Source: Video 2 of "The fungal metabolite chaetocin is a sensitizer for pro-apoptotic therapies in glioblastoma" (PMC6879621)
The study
The authors test a library of drugs against chromatin-modifying proteins on human glioblastoma cell lines, alone or with the death ligand TRAIL, and follow up one of them, the fungal metabolite chaetocin, an unselective histone methyltransferase inhibitor.

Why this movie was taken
It is the chaetocin-only condition (100 nM) in a set of four; the others are untreated control, TRAIL only (100 ng/ml) and both together. The cells are U87MG, a human glioblastoma line, in a culture well at 37 °C with 5% CO2. Single greyscale transmitted-light view, 10x air objective, inverted microscope; no fluorescent marker is described. Imaging began right after the drug was added. The supplement states one image every 6 min for 16 h, but the file has about 448 frames, more than that gives, so the real time per frame is unsure. No clock is visible in the first and last frames. Printed scale bar 0.2 mm.

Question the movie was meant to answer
How do the shape, behaviour and survival of U87MG cells change, if at all, over time in chaetocin alone?

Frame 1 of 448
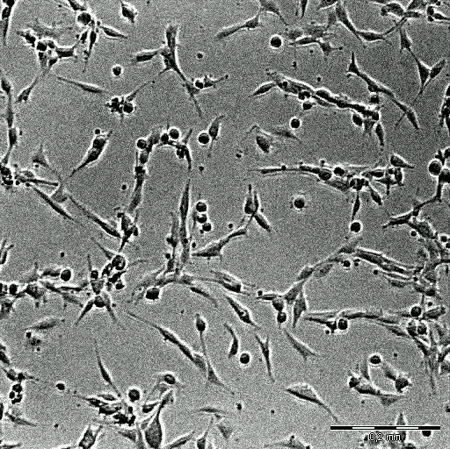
U87MG glioblastoma cells crawl and divide on the dish floor, pulling themselves out along adhesions and an actin and microtubule skeleton. Here most are still well spread, with spindle or triangular bodies and long thin processes, and many line up end to end in cords or gather in knots with open substrate between them. This line is known to prefer its own neighbours and to heap up rather than form an even sheet, so the cords are probably its normal habit.

Chaetocin has only just been added, so this is effectively the baseline. It inhibits histone methyltransferases such as SUV39H1, and in other work it also raises oxidative stress. Loss of repressive histone marks would have to act through changed transcription, probably over hours, whereas oxidative damage could come sooner. The test is whether the drug alone kills, or only alters the cells in ways that might matter once TRAIL engages its death receptors.

Some cells are already round, singly or in grape-like clusters beside the cords. Without a marker they could be mitotic, poorly attached or dying, and the smallest specks are probably debris. This rounding is too early to credit to the drug; later death would show as new shrinkage, blebbing and detachment among the spread cells.

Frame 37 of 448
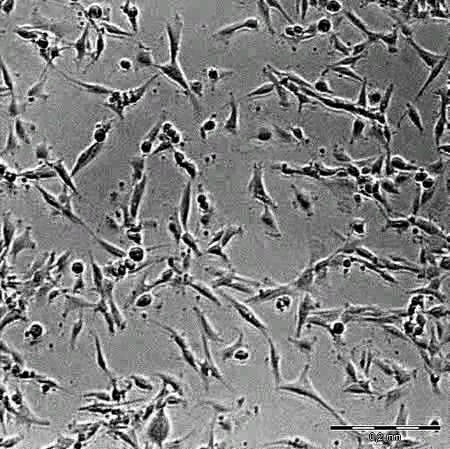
The U87MG cells are still anchored and migrating, so chaetocin has not caused general collapse in this first stretch (roughly 1.3 to 3.6 h, depending on which timing is right). The star-shaped knot at lower left loosens as its cells spread and elongate into the gap below, and the arched cord near the centre-left thins into separate segments. That takes new protrusion at the front and release of old adhesions, so the actin and adhesion machinery still works.

Rounding runs both ways. The isolated round cell right of centre flattens and grows processes, so at least some of the early round cells were alive, perhaps settling late or leaving mitosis. Near the left edge a spindle cell rounds up and stays round. Mitotic entry or early death could explain it, since no division is visible yet. A few round cells look lobed, possibly blebbing, but without an untreated comparison this cannot be pinned on the drug.

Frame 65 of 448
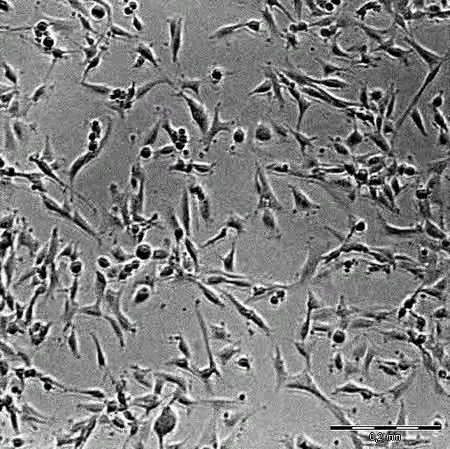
The U87MG cells keep remodelling their contacts and crawling, so by about 2.3 to 6.5 h in chaetocin their adhesion turnover and actomyosin contraction still work. The Y-shaped pair at upper centre-left separates: the upper cell stays put as a spindle while its partner moves away by about 70-80 µm. Below centre, a cord breaks as its two cells draw apart, leaving bare substrate and shortened processes. Such separation is expected of motile cells that stick loosely to each other, and the drug need not be driving it.

The rounded cells do not share one fate. At lower left, one becomes lobed, shows two or more dark bodies, then partly flattens but stays attached; division with daughters respreading or slow blebbing could both explain this. Two round cells nearby stay round throughout, making a brief, normal mitosis less likely for them, though arrest and early death remain possible. Most of the population is still spread, so there is no wave of killing.

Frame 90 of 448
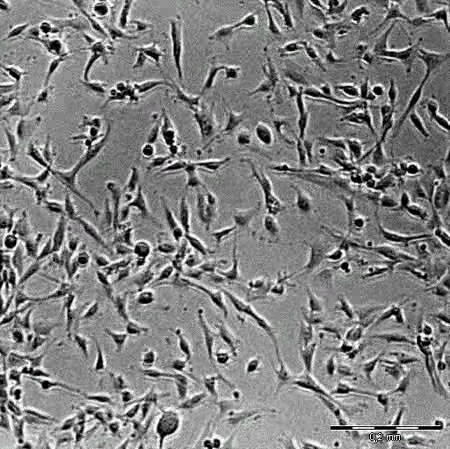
The U87MG cells are, on balance, spreading rather than dying, which argues against early killing by chaetocin alone (now about 3.2 to 9 h). Stacked round cells beside the curved spindle cell at upper left, and others in nearby clusters, flatten and put out processes. The isolated round cell at upper centre gains a process reaching its neighbour. Dying cells should not rebuild adhesions, so many early round cells were alive, probably settling late after plating.

Motile contacts keep turning over: at lower left one cell pulls off the end of a chain and stands alone as a triangle, while two cells above centre lengthen and join a third in a star.

Some cells go the other way. A stretched cell at lower left rounds up just before this frame, and an oval cell near the centre becomes more compact; mitosis or early death could explain either. The large round cell at left-centre and a smaller one to its left stay round, which still suits arrest or poor attachment better than brief mitosis.

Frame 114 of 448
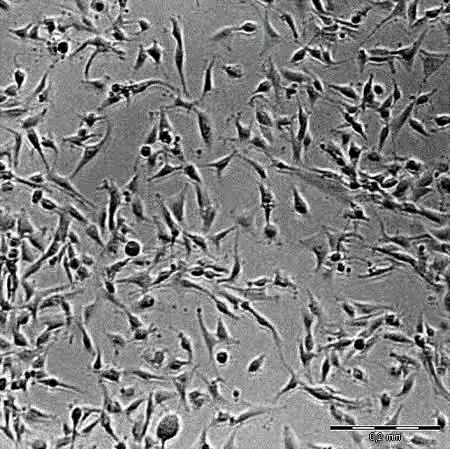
The U87MG cells go on re-adhering and reorganising, so chaetocin alone still shows no wave of killing by about 4 to 11 h, and several rounded cells again prove viable. The lobed cell at lower left becomes compact, then elongates and finally spreads into a thin, irregular sheet. No pair of daughters can be resolved, so this could be mitotic exit or recovery from blebbing, but it weakens the idea that the cell was dying. The oval cell near the centre also flattens, making early death an unlikely explanation for its compaction.

Contact turnover continues: the star above centre breaks up as one cell crawls away, and the attached pair above it separates. In contrast, round cells at right-centre flatten and merge into a thickening diagonal cord, as expected of cells that favour their neighbours.

The large round cell at left-centre stays round, and another below centre keeps a compact, bright-rimmed outline. Mitotic arrest, poor attachment and slow death all remain possible.

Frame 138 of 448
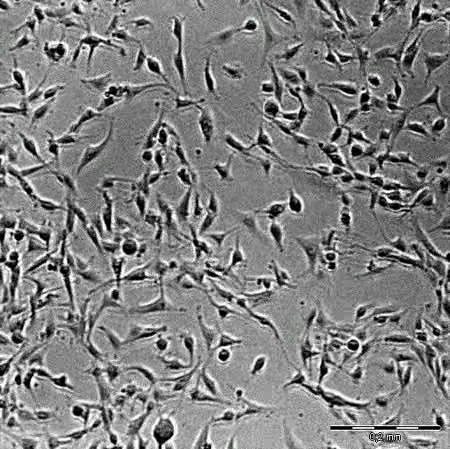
By about 5 to 14 h in chaetocin alone, the U87MG cells still spread, crawl and swap partners, so attachment and cytoskeletal control persist in most of them. A compact cell below the large round one at left-centre flattens, then stretches into a triangle with long processes. Near the centre, the beaded chain breaks; its rounded end cell becomes a free spindle as the cell above joins a teardrop-shaped neighbour.

The cell at lower left that had spread into a thin sheet narrows and rounds up again. A second mitosis so soon is unlikely, so its earlier rounding probably reflected unstable adhesion or blebbing, and my suggestion that it was not dying is less secure. Right of centre, a cell rounds, then shows two stacked bodies: probably a division, though blebbing is possible.

At upper left, a smooth round cell gives way to a ragged, multilobed cluster, a candidate for blebbing death. The long-lived round cells at left-centre and below centre persist.

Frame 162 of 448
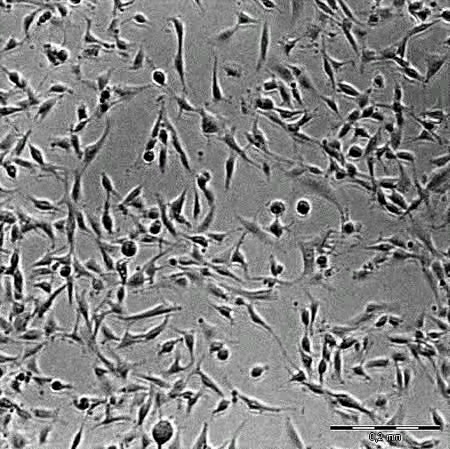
The U87MG cells still polarise and crawl at about 6 to 16 h in chaetocin alone, but rounding is now conspicuous in several separate places. Near the centre, the teardrop cell and its neighbour pull in their processes and become two separate round cells. Since both were already present, this is not one division; mitotic entry, contraction or early death remain possible. A spindle cell at upper centre-left also rounds, as does one at lower left, which keeps thin tails.

Recovery continues too: the small round cell left of the long-lived one below centre spreads into a spindle. The triangular cell above it withdraws its upward process and lengthens sideways, which requires working adhesion turnover and directed traction.

The two stacked bodies right of centre do not spread as a daughter pair. One dark body remains, joined by a thin process to a broad, flat neighbour, so completed division is less likely, but the held contact argues against death. Just below it, an older round cell with a small piece beside it stays unspread. The ragged upper-left cluster also stays unspread, so death is possible there. These losses look sporadic, and chaetocin's contribution cannot be judged without the control.

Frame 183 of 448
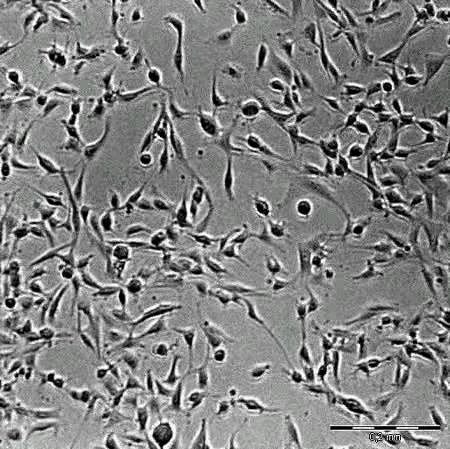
Single U87MG cells keep contracting and recovering out of step at about 6.5 to 18 h in chaetocin alone, so most still control their adhesion. At lower left, a cell rounds briefly, then lengthens into a spindle bridging two neighbours, while the triangular cell beside it draws into a ball. The rounded spindle at upper centre-left keeps a tail, arguing against early death there. Of the two round cells near the centre, one moves away and becomes oval and lobed; its partner stays round.

At upper centre, several cell bodies thicken or round while keeping processes, one becoming large and bright-rimmed. Retraction or mitotic entry could explain it.

Some cells look less recoverable. A spindle at lower left rounds smoothly, then turns irregular with a small body beside it, probably blebbing, although division is possible. Right of centre, the older round cell has parted further from its fragment and neither respreads, so poor attachment or slow death remain possible. By contrast, the cell above it that had shown two stacked bodies still has a process, so it is probably alive. Losses remain scattered rather than a wave.

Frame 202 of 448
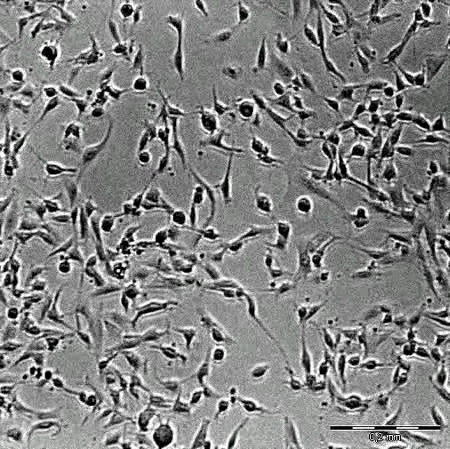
Fragmentation becomes clear in at least one U87MG cell by about 7 to 20 h in chaetocin alone, the strongest sign of death so far. The large round cell at left-centre, long flanked by a smaller bubble-filled body, loses its smooth outline within about ten frames and breaks into small dark beads. Division would leave two intact daughters, so caspase-driven blebbing fits better, though necrosis and chaetocin's role cannot be settled without markers and the control. The bright bubbles below it were there before the break-up, so they probably belong to a separate vacuolated or dying cell.

At upper left, a branched cell gives way to a beaded cluster, possibly a second death. Nearby, the ragged cluster I had thought dying draws together into a smooth, compact body with a tail, so its raggedness was not irreversible fragmentation. The irregular cell at lower left with a small body beside it also reverses, stretching into a spindle with processes. At right-centre, the cell that had shown stacked bodies rounds again and becomes lobed, which could be division or blebbing. Most neighbours of the fragmented cell stay spread, so death remains local and unsynchronised.

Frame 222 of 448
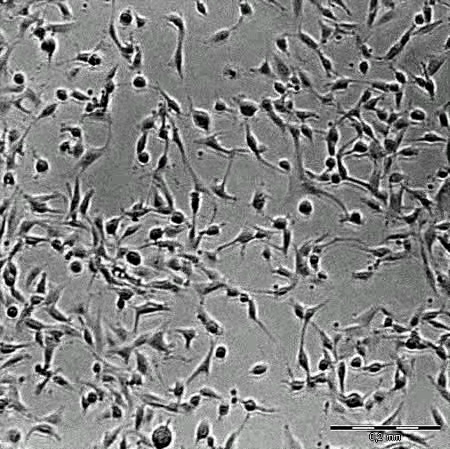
Death is still local in the U87MG cells at about 8 to 22 h in chaetocin alone. The fragmented cell at left-centre does not recover: its beads disperse, and living spindle-shaped cells occupy the space. Whether neighbours engulf the pieces or they drift off cannot be told. The bubble-filled body that flanked it persists without spreading.

Beside the bubbles, a smooth round body appears within a few frames and enlarges, staying intact. A spread neighbour has probably rounded up, through mitotic entry or early death. Farther up the left side, a tailed spindle also withdraws into a ball.

Other cells regain adhesion. The beaded cluster at upper left gives way to thick, smooth, elongated bodies, so a second death there is now doubtful. The lobed right-centre cell becomes a single oval body with a process, so reversible blebbing now looks likelier than division. Above centre, a compact lobed cell stretches into a long spindle, and below centre a migrating cell retracts its very long tail. Both need working actomyosin and adhesion turnover, so the drug has not disabled the population, though its effect on these individual losses needs the untreated control.

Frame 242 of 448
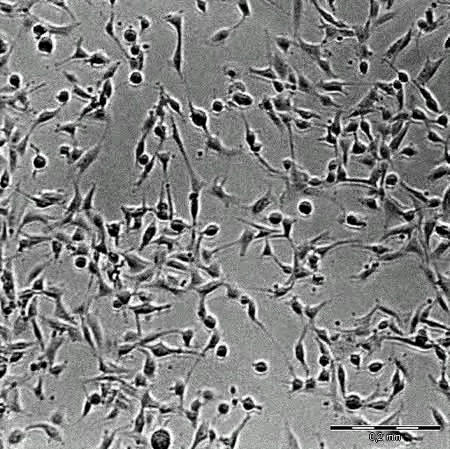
Rounding again proves reversible in the U87MG cells, at about 8.6 to 24 h in chaetocin alone. The smooth round body beside the left-centre bubbles lengthens within a few frames, then flattens among its neighbours. Early death, which I had offered for it, is now unlikely; no daughter pair is visible, so transient contraction fits better than division, although mitosis is not excluded.

The bright bubbles themselves shift and draw out into a beaded cluster but do not spread as a cell, which suits a dying, vacuolated cell or debris carried by a neighbour. At lower left, a lobed cluster separates from a tapered cell and stays compact, possibly another dying cell.

Most other cells still control traction: two cells above centre lose the long process joining them, while an oval cell at right flattens. New rounding near the centre and at right-centre roughly offsets these recoveries. At upper centre, a bright-rimmed cell widens, then has a paler round body beside it; blebbing or division could explain this. Death remains sporadic.

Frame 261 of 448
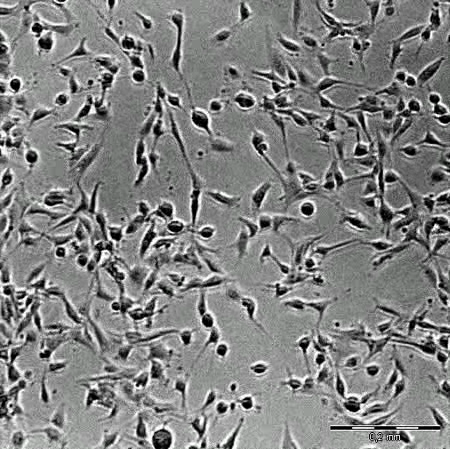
Rounding becomes more noticeable among the U87MG cells at upper right, at about 9.3 to 26 h in chaetocin alone, but it still cannot be equated with death. An elongated cell near the right edge contracts into a ball beside two compact neighbours. Farther inward, two similar round bodies now touch. They could be division daughters, though a cell was already next to the first, so two cells meeting is as likely.

Elsewhere adhesion persists. Near the centre, a round cell flattens between two spread neighbours, and the cells bridging the gap above left-centre release their long processes within about ten frames, their bodies gathering into the cluster below. The bright-rimmed upper-centre cell loses its pale companion and remains one intact oval, favouring blebbing over division.

At lower left, the compact lobed cluster sheds a small round body that stays apart and never spreads, strengthening the case for death. The left-centre bubbles merely stretch into a beaded string, probably dragged by moving neighbours. Losses remain local.

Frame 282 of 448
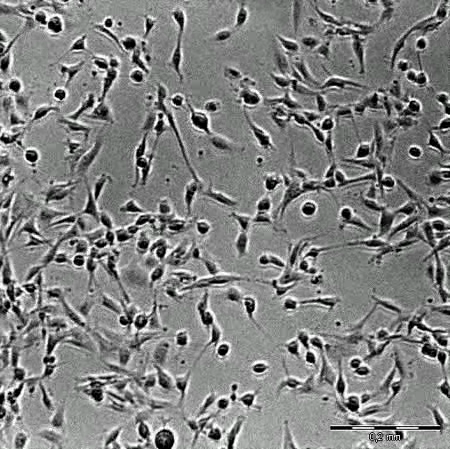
Contraction now outweighs respreading in the U87MG cells at about 10 to 28 h in chaetocin alone, though most cells still hold the substrate. At lower left, an irregular cell draws in its extensions within about ten frames and becomes a smooth ball beside an already round neighbour. Another loses its long process and stays compact. Near the centre, two triangular cells thicken or round at one end, and at right-centre a spread cell becomes an isolated ball. Drug-induced stress could be weakening adhesion, but crowding, mitotic entry and early death would look alike here, and no clear division is visible.

Traction survives elsewhere: the cell above centre releases its long anchoring process and moves off as a free spindle, and a compact group at upper right gives way to a long spindle.

The left-centre bubbles bunch at the upper end of a spindle cell, then fade from view. Engulfment, dispersal or a tilt out of focus could each explain that. New fragmentation is scarce, so the added rounding is not yet a killing wave.

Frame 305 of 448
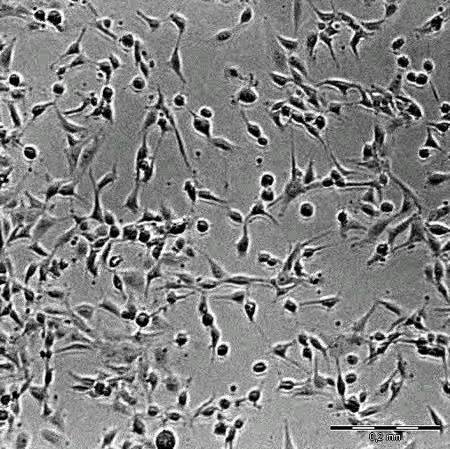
Fragmentation resumes in a lower-left U87MG cell at about 11 to 30 h in chaetocin alone. A smooth round cell among the strands, one of the long-lived ones, becomes lobed within about eight frames, then breaks into a beaded cluster that does not respread. Such rapid blebbing resembles apoptosis, but without a caspase marker necrosis remains possible.

To its right, the bright bubbles show again at the upper end of the spindle where they had bunched, then part from it as a ring-like remnant with a bright centre, leaving the spindle shorter but intact. They are therefore probably the old bubble-filled body coming away from a living neighbour rather than a new death.

The recently rounded cell beside its already round neighbour stays smooth, with thin strands to the substrate and no daughters, so it has neither divided nor fragmented.

Near the centre, a compact cell extends three processes, showing working adhesion, while a spindle above shortens and gains a small round body, by blebbing, contact or division. Death now recurs, but most cells remain attached, and chaetocin's share needs the control.

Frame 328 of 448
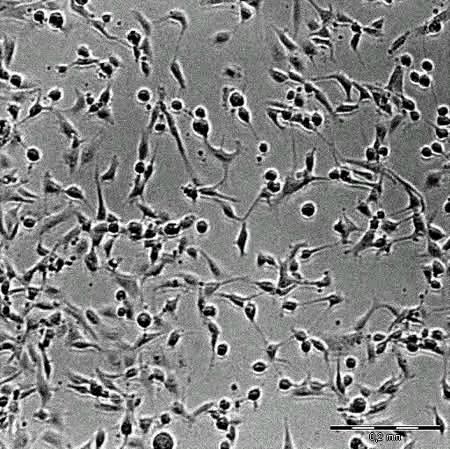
The U87MG cells that bordered the recent death are now under strain, but most still control their adhesion at about 12 to 33 h in chaetocin alone. At lower left, the shorter spindle left beside the ring-like remnant draws in its processes within about eight frames and stays a smooth ball. Delayed death is possible there, but so are mitotic entry and simple retraction. The remnant and the nearby beaded cluster never respread, supporting irreversible death of the beaded cell.

Rounding also spreads along the right edge, where a triangular cell gives way to a round body beside its neighbour, and a stretched group at right-centre thickens into compact bodies. Toward the centre, the compact cell tethered to the end of a spindle becomes knobbly, possibly blebbing.

Recovery continues too. A round cell at right-centre flattens into a star, another at lower left regains processes, and above centre a cell spreads a broad curved front, which needs actin-driven protrusion. The spindle at upper centre moves up to the bright-rimmed cell, leaving its small round companion behind as an intact, roughly cell-sized ball, so blebbing is now less likely there. No cell clearly breaks apart.

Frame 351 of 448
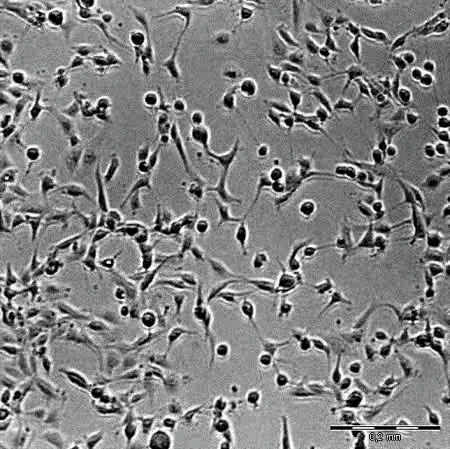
Death recurs in one U87MG cell at about 12.5 to 35 h in chaetocin alone, but most of the population remains attached. At upper left, the smaller of two adjacent round cells breaks up over roughly eight frames into a ragged, beaded trail that does not respread. The larger stays whole, so the death appears cell-autonomous; apoptosis fits, though necrosis cannot be excluded.

Many other round cells recover. The row along the cord at left-centre flattens into elongated bodies, and the compact group below the fragmented cell spreads into branched spindles, so integrin adhesion and actin protrusion still work. At lower left, the large smooth ball neither divides nor fragments, while the beaded cluster bunches up but stays unspread.

Rounding continues elsewhere: one cell in the central star becomes a large, bright-rimmed ball as its neighbours to the right disconnect, and several bodies round along the right-centre cord. At upper centre, the bright-rimmed pair loosens, then one cell rounds again, favouring reversible contraction. Losses remain sporadic.

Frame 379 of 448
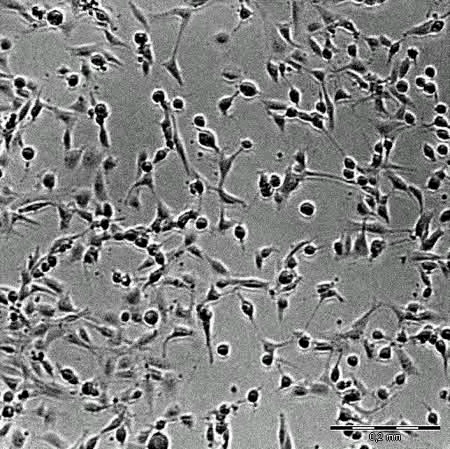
Rounding slightly outpaces respreading in the U87MG cells at about 13.5 to 38 h in chaetocin alone, but it advances cell by cell. At left-centre, a spread cell withdraws its edges within about 14 frames and stays a ball. Farther inward, the ring-like remnant, still holding a bright, vacuole-like centre, loses a short tail, bubbles again and ends against a compact round cell. It has not spread since it parted from the spindle, so a dying, vacuolated cell fits best, though death is unproven.

Along the left-centre cord, several bodies become more beaded, and right of centre a cell releases its long process and gathers beside its round neighbours. Weakening adhesion, perhaps from drug stress, could explain this, as could ordinary retraction.

Working traction persists: the clump at upper left sends out a spindle, and a round cell below centre elongates. At the upper-left border a dark, lumpy cluster appears; it could be a dying cell or several compact ones entering together. The large smooth ball at lower left still neither divides nor fragments, suiting prolonged arrest or poor attachment.

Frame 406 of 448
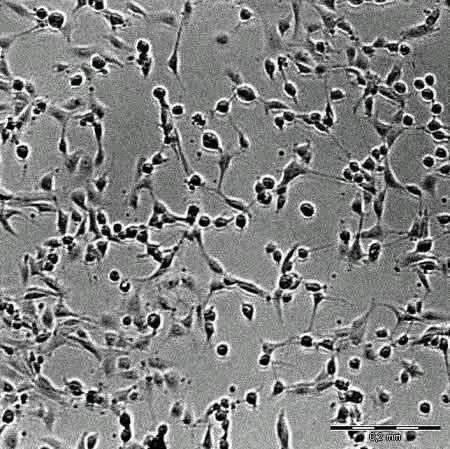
Another U87MG cell probably begins to die at about 14.5 to 40 h in chaetocin alone. Above centre, a smooth round cell next to a larger bright-rimmed one becomes a knobbly cluster, as in apoptotic blebbing; since blebbing has reversed here before, only failure to respread would confirm it. A big round cell at the bottom edge turns into a dark, irregular mass, through condensation or neighbours piling up. The lumpy cluster at the upper-left border instead draws out into compact, cell-sized bodies, so a death there is less likely.

The remnant with the bright centre separates from its round partner, and both stay small and round without beading, so death there is still unproven.

Contraction also continues: below centre, a long spindle shortens and thickens, and a teardrop cell withdraws its tail. Yet at left, a ball regains a triangular outline and stacked round bodies lengthen into a spindle, while cells near the centre link into a row. Integrin adhesion and actomyosin traction therefore still work in many cells. Losses remain scattered, and only the untreated control can show chaetocin's share.

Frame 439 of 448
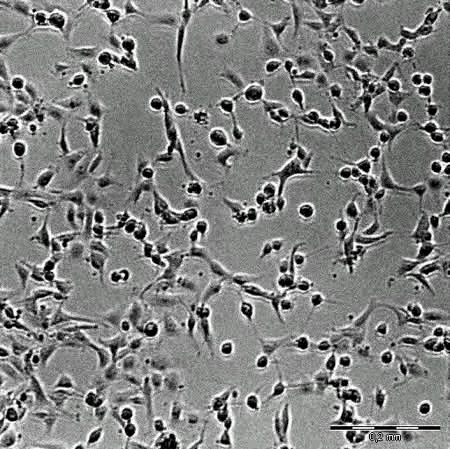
Near the end of the movie, at about 15.5 to 44 h in chaetocin alone, most U87MG cells remain attached, while scattered individuals have died. The knobbly cell above centre never respreads, so blebbing there now looks irreversible, most likely apoptosis. At the left edge, a lumpy compact body breaks into beads and bubbles, probably another death. The dark mass at the bottom edge also stays unspread, but could be dying or piled-up cells.

Cells still break and remake contacts. The star-shaped cell at centre-right loses its long process, and the cell left of it releases its lower tail and curls into a short fan. The central row comes apart, and some of its cells gather beside the round trio, one looking ragged, so blebbing is possible.

At lower left, a compact cell flattens and another extends a long process, showing working adhesion and protrusion. The large smooth ball still neither divides nor fragments, and the shrunken pair rejoins without beading. Chaetocin alone therefore causes no synchronous killing here; whether it raises rounding or death needs the control.

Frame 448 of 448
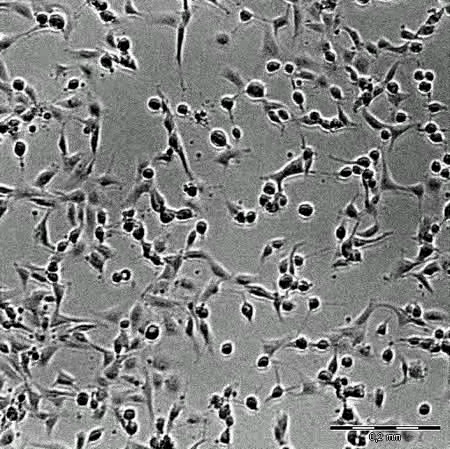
By the end of the movie, at about 16 to 44 h in chaetocin alone, most U87MG cells are still attached and many still pull on the substrate, so the drug has not killed the population. At lower left, a cell stretches into an upright spindle joining a dark pair above to a long horizontal process, which needs new adhesion and traction. Above centre, a tailed cell releases its link to its partner and becomes a separate ball.

The knobbly cell above centre loosens into scattered beads, confirming irreversible fragmentation, probably by apoptosis. Near the bottom left, a lobed body resolves into a smooth ball beside smaller pieces; blebbing, division or separating neighbours could explain this. The ragged cell beside the central round group now looks smoother and tapered, weakening my suggestion of blebbing there. The large smooth ball and the shrunken pair are unchanged.

Across the movie, deaths were scattered and rounding often reversed, yet about three times as many cells are round as at the start. The untreated companion field ends nearly as it began and stays well spread, so chaetocin probably weakens adhesion or favours rounding, although one field of each cannot exclude well-to-well differences.

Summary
U87MG glioblastoma cells hold the dish through adhesions and pull themselves along with actomyosin, joining and leaving loose cords. Frame rate is unsure, so each time has a low and a high value. Shape change per frame, set against the same laboratory's 24 h control sampled every 5 min, suggests less than 6 min per frame, but image scales were not matched. Up to frame 138 (about 5 to 14 h), cells mostly crawled, swapped partners and spread, and many early round cells flattened, so they were alive. From about frame 162 (6 to 16 h) rounding became more common, though many cells respread, probably through transient loss of traction. Detected round cells rose from about 12 per frame at the start to 27 by frames 225 to 288 and 39 at the end. The first clear fragmentation came by frame 202 (7 to 20 h), with further cases near frames 305, 343 and 397 to 448. Beads that never respread suggest apoptosis, but necrosis is not excluded. In other solid tumour cells, chaetocin raised reactive oxygen species and killed even when caspases were blocked (PMC3261675). By the end, round cells had increased on both sides, most on the right, and more substrate was bare than at frame 138 on both sides. Many cells still held and pulled on the dish.

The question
In this movie chaetocin alone allows early spreading and migration, followed by a gradual, unsynchronised shift toward rounded, clustered cells and scattered death. Frames 1 and 138 show mainly spread cells; frames 328 and 448 show the shift. Frames 202, 305, 343 and 448 show the clearest fragmentation, while spindles at 448 show that many cells survive. The untreated companion shows no lasting rise in round cells (about 9 per frame at the start, a passing peak near 20, 12 at the end) and stays well spread, so the rounding is probably a chaetocin effect, although each condition is one field. In chaetocin plus TRAIL, nearly all cells are fragmented or clumped by frame 328, so chaetocin alone causes nothing like that wave. The movie answers the question partly: rounding mixes living, mitotic, stressed and dying cells, so survival cannot be scored, and TRAIL alone was not compared here, so sensitisation is not tested.

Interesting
First, some cells stay round very long. One below centre is round from about frame 90 to 448 (about 13 to 36 h), and one right of centre from about 150 to 448 (about 11 to 30 h); both are about 23 µm wide. Mitotic arrest, perhaps from disturbed pericentric heterochromatin, or failed adhesion could explain this. Persistence is fairly sure; cause is not. Two other long-lived round cells, at left-centre, eventually fragmented (by frames 202 and 305), so long rounding can end in death. Test with H2B-GFP imaging and phospho-histone H3.

Second, a granular cell at the bottom edge starts as a tailed teardrop, rounds up to about 36 µm, nearly twice most round cells, and darkens into an irregular mass near frames 388 to 397. It could be a polyploid cell, a cell-in-cell structure or an aggregate. Size is fairly sure, identity a guess. Test with DNA and membrane dyes.

Third, the field looks fuller at frame 138 than at frame 1, although few divisions were resolved. Textured, cell-covered area rose from about 76% to 85%, which spreading alone could produce; proliferation, settling or immigration could contribute. Confidence is moderate, since cells were not counted. Test with nuclear tracking and EdU against control.

